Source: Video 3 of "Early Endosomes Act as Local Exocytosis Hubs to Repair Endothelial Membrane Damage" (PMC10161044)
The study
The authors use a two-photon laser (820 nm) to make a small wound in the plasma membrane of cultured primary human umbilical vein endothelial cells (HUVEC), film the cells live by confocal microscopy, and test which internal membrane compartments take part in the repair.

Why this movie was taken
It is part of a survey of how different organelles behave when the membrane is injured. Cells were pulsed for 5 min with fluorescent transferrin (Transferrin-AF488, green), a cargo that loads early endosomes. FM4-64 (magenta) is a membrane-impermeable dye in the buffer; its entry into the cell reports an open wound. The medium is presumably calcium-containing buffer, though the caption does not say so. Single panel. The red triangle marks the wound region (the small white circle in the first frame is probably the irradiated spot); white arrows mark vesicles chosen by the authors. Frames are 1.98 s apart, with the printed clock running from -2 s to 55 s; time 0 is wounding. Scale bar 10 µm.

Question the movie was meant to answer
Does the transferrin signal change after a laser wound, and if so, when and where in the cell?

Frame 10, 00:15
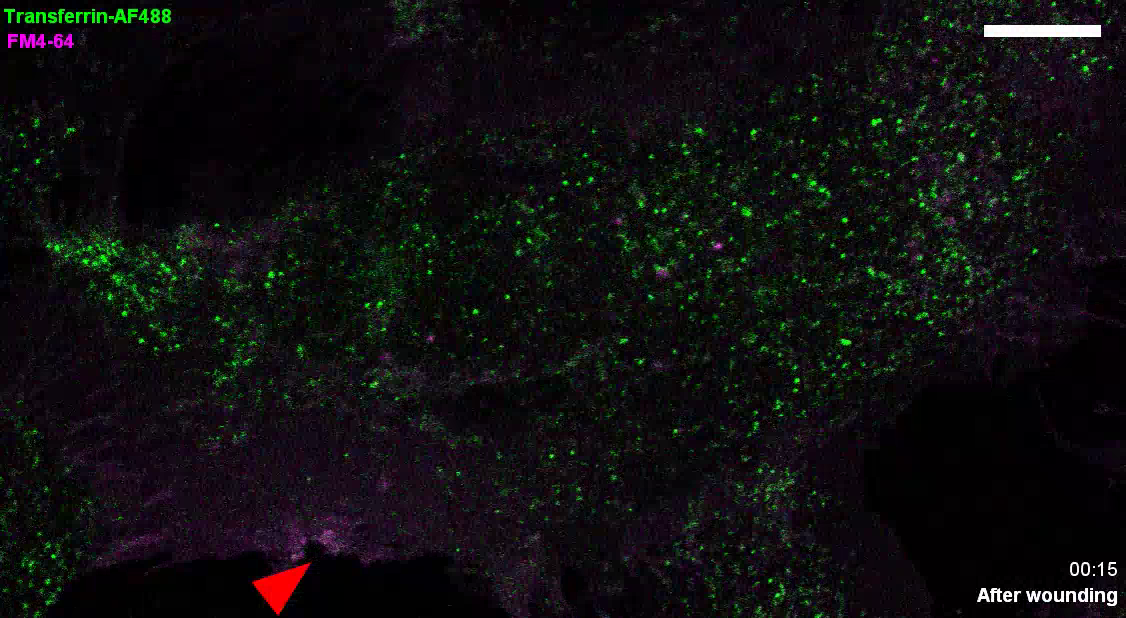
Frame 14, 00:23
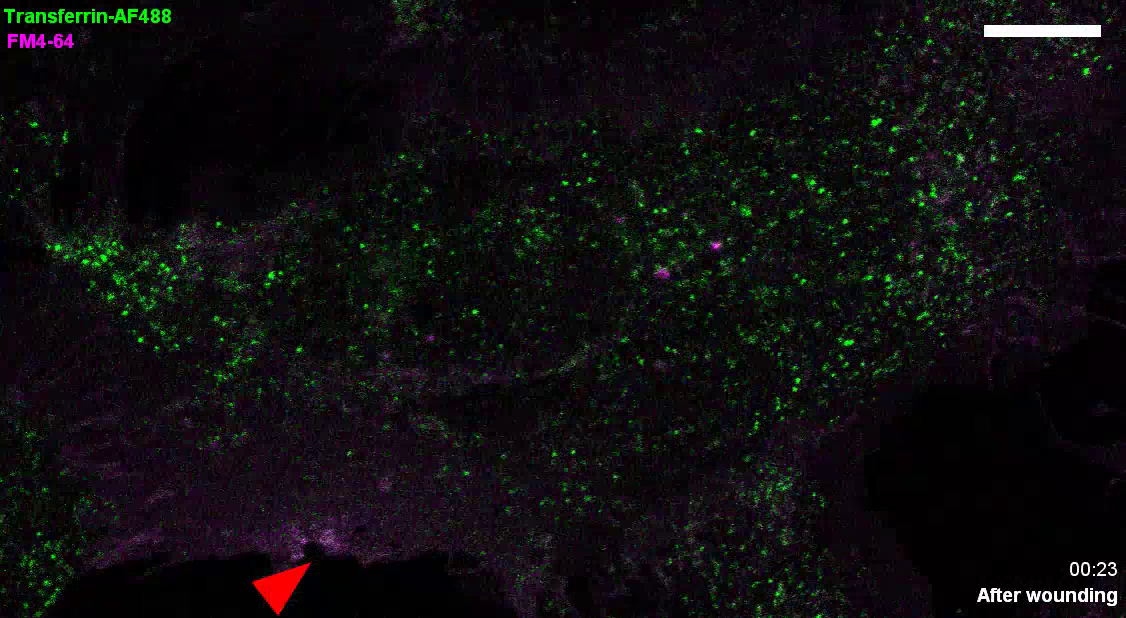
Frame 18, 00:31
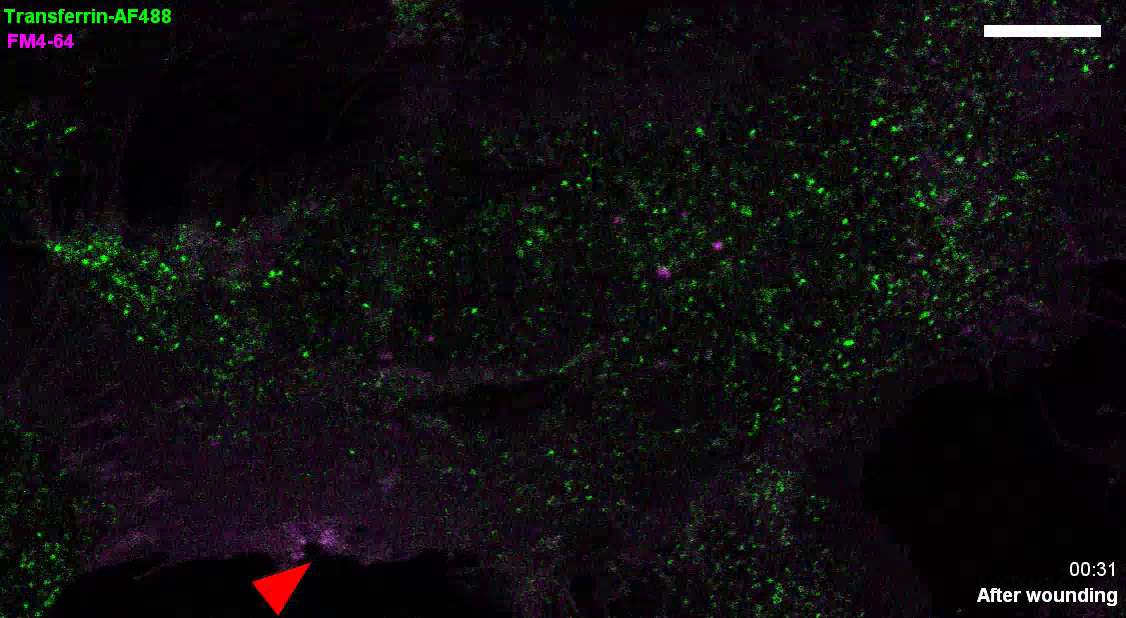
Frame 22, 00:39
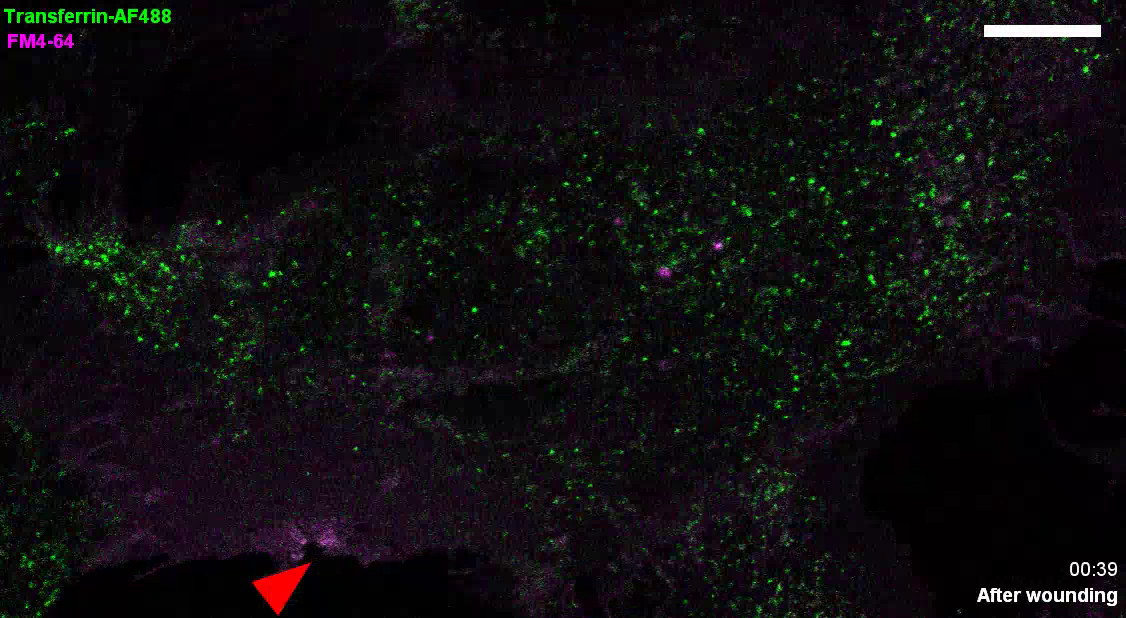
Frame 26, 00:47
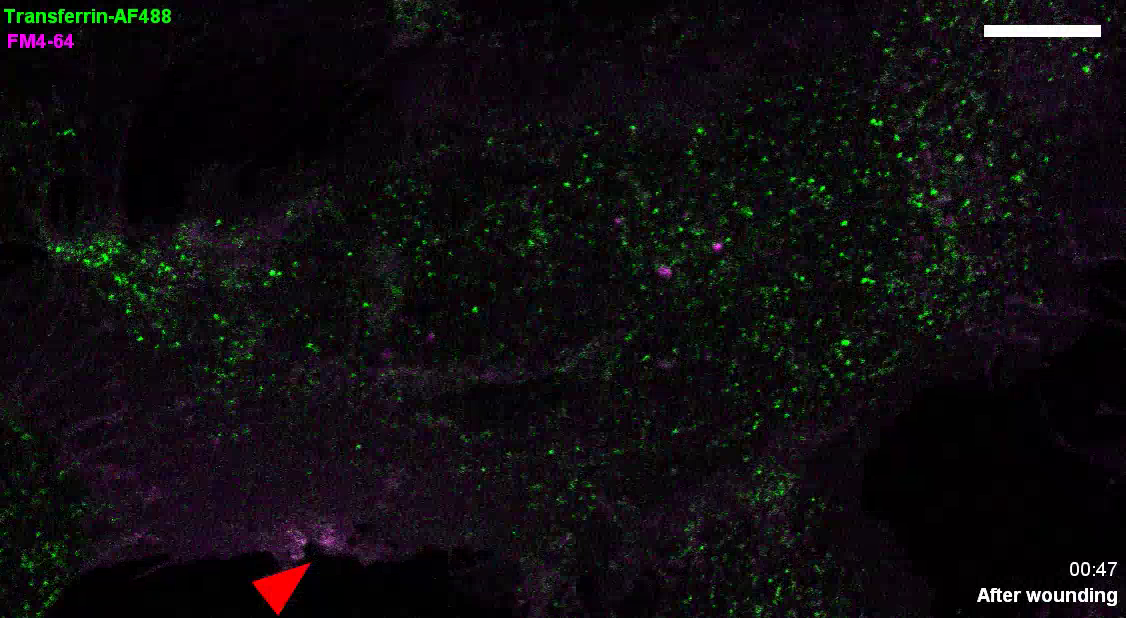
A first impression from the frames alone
Two bright FM4-64 spots switch on late and stay fixed, far from the hole. Frames: two compact FM4-64 spots become bright by frame 10, long after the transferrin loss has slowed, and persist to the end without a trail of dye from the wound or obvious transferrin overlap. Known: FM dyes label membrane newly exposed to the medium, and endothelial cells release Weibel-Palade bodies after calcium rises. Inference: a slower second class of calcium-triggered exocytosis, such as Weibel-Palade bodies or lysosomes staying as open cavities, may follow endosome fusion. Bulk membrane uptake or particles landing on the cell are alternatives.

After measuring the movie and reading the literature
Wounded cell shows dye dots far from hole
After a laser wound at one edge of a blood-vessel cell, small fixed dots of membrane dye switch on one by one tens of micrometres from the hole, and in one sister cell carrying a lysosome marker most of the clear dots lie on marked compartments, so they are probably late endosomes or lysosomes opening to the outside, which the paper already reports by another method.

A cell torn at its edge takes in calcium, and calcium can make internal compartments fuse with the surface. FM4-64 in the bath lights any membrane it reaches. The first reader saw two magenta spots appear far from the hole and suggested a slower second class of exocytosis.

What this needs and lacks comes first. Video 3 has no lysosome or Weibel-Palade marker, only two frames before the wound, and neighbours too small in area to serve as a control (0 sites where 0.9 is expected). No calcium-free dye movie is supplied. The organelle and the trigger are therefore inferred.

The spots themselves are real: 2 of 2, at 43.5 and 38.6 µm, near zero at frame 8, near plateau by frames 10-11, fixed to the end. Focus, drift and display do not change then, and no transferrin spot is lost beneath them. But they are the brightest of nine distant switch-on sites, against none switching off, and the series starts at frame 3. 'Late' describes these two, not the class.

Video 2, one cell with LAMP1-mGFP, gives the best clue. Distant dye spots lie on LAMP1 structures in 7 of 12 cases against 21% by chance, and in 5 of the 6 stronger cases. At two sites LAMP1 falls as the dye rises, once within about a frame and once as late as frame 21. As a group the loss exceeds that of similar nearby LAMP1 structures only modestly (0.46 against 0.67, p = 0.03), and two of the five sites are ordinary. Video 1 shows no distant spot, so the effect appears in 2 of 3 dye movies including this one.

I favour late endosomes or lysosomes opening to the medium, about 65%. Dye reaching organelles through the wound is a serious rival: the paper's calcium-free still shows dye on endosomes near an unsealed wound, and its NEM-treated cell shows puncta. Sudden onset 40 µm away without a trail argues against it here. Weibel-Palade bodies remain possible.

The paper already reports the main biology: pHluorin-LAMP1 shows lysosomal exocytosis near and far from wounds, calcium-dependent and dispensable for resealing. Its own Fig. S3G shows the dots at 55 s without comment. FM dyes report fusion of lamellar bodies, and fused lysosomes leave puncta. What remains is small: FM4-64 may report these openings in the same movies, some after the paper's 13 s plots end. Wash-out, U18666A, and LAMP1 with VWF would decide.

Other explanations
1. Dye entering through the wound and staining internal compartments from the cytosol, about 15%. For: in the paper's EGTA still the FYVE endosomes near the unsealed wound look white, i.e. dye-positive (Fig. S5A), and NEM-treated cells, where SNARE fusion is inhibited, also show FM4-64 puncta (Fig. 4E); two large diffuse Video 2 sites (736,400; 738,379) stain slowly. Against for A and B: sudden onset 39-44 µm away, no trail, dark surroundings.
2. Weibel-Palade bodies, about 13%. For: HUVEC, calcium rise; fused empty ones persist (PMC5558267). Against: 5 of 6 stronger Video 2 sites are LAMP1-positive. No VWF marker, so not excluded for A and B.
3. Debris landing or bulk uptake, about 5%. Against: co-position with LAMP1. Not directly excluded in Video 3; the neighbour control is too small.
4. Early-endosome fusion, about 1-2%: no transferrin loss at A or B; 0 far sites in Video 1.
5. Focus, drift or display artefact, below 1%.

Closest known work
Nearest: PMC10161044 (the source; passages and figures opened): same cells and wound, LEL exocytosis near and far by pHluorin-LAMP1. Left as new: only that FM4-64 spots may report it in the same movies, with onsets up to about 45 s.
PMC439782 (passages opened): calcium-triggered lysosome exocytosis in fibroblasts; contents or CD63 often stay as puncta. Differs: no FM dye, no laser wound.
PMC5558267 (passages opened): tried FM1-43 and FM4-64 entry into fused Weibel-Palade bodies; hard to quantify from background. Differs: secretagogue, other organelle.
PMC2882333 (passages opened): FM1-43 rise marks lamellar-body fusion in pneumocytes. Differs: cell and stimulus.
PMC7391398 (passages opened): FM4-64 only as a surface marker in astrocytes.
PMC4814109 (search opening only): lysosome exocytosis in wound repair.

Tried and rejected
Focus, drift or brightness jump at frames 9-10: none. Weak sites (15-20): dropped, because the reversed test finds nearly as many (7 against 12). 'LAMP1 loss 42% against 4%' as proof of fusion: weakened by a null limited to LAMP1-positive structures (0.46 against 0.67, p = 0.03; 2 of 5 sites extreme). Neighbour-cell control: too small to count. Early-endosome origin: no transferrin loss. A separate late phase: rejected, onsets start at frame 3. First peak lists were full of captions and compression artefacts.

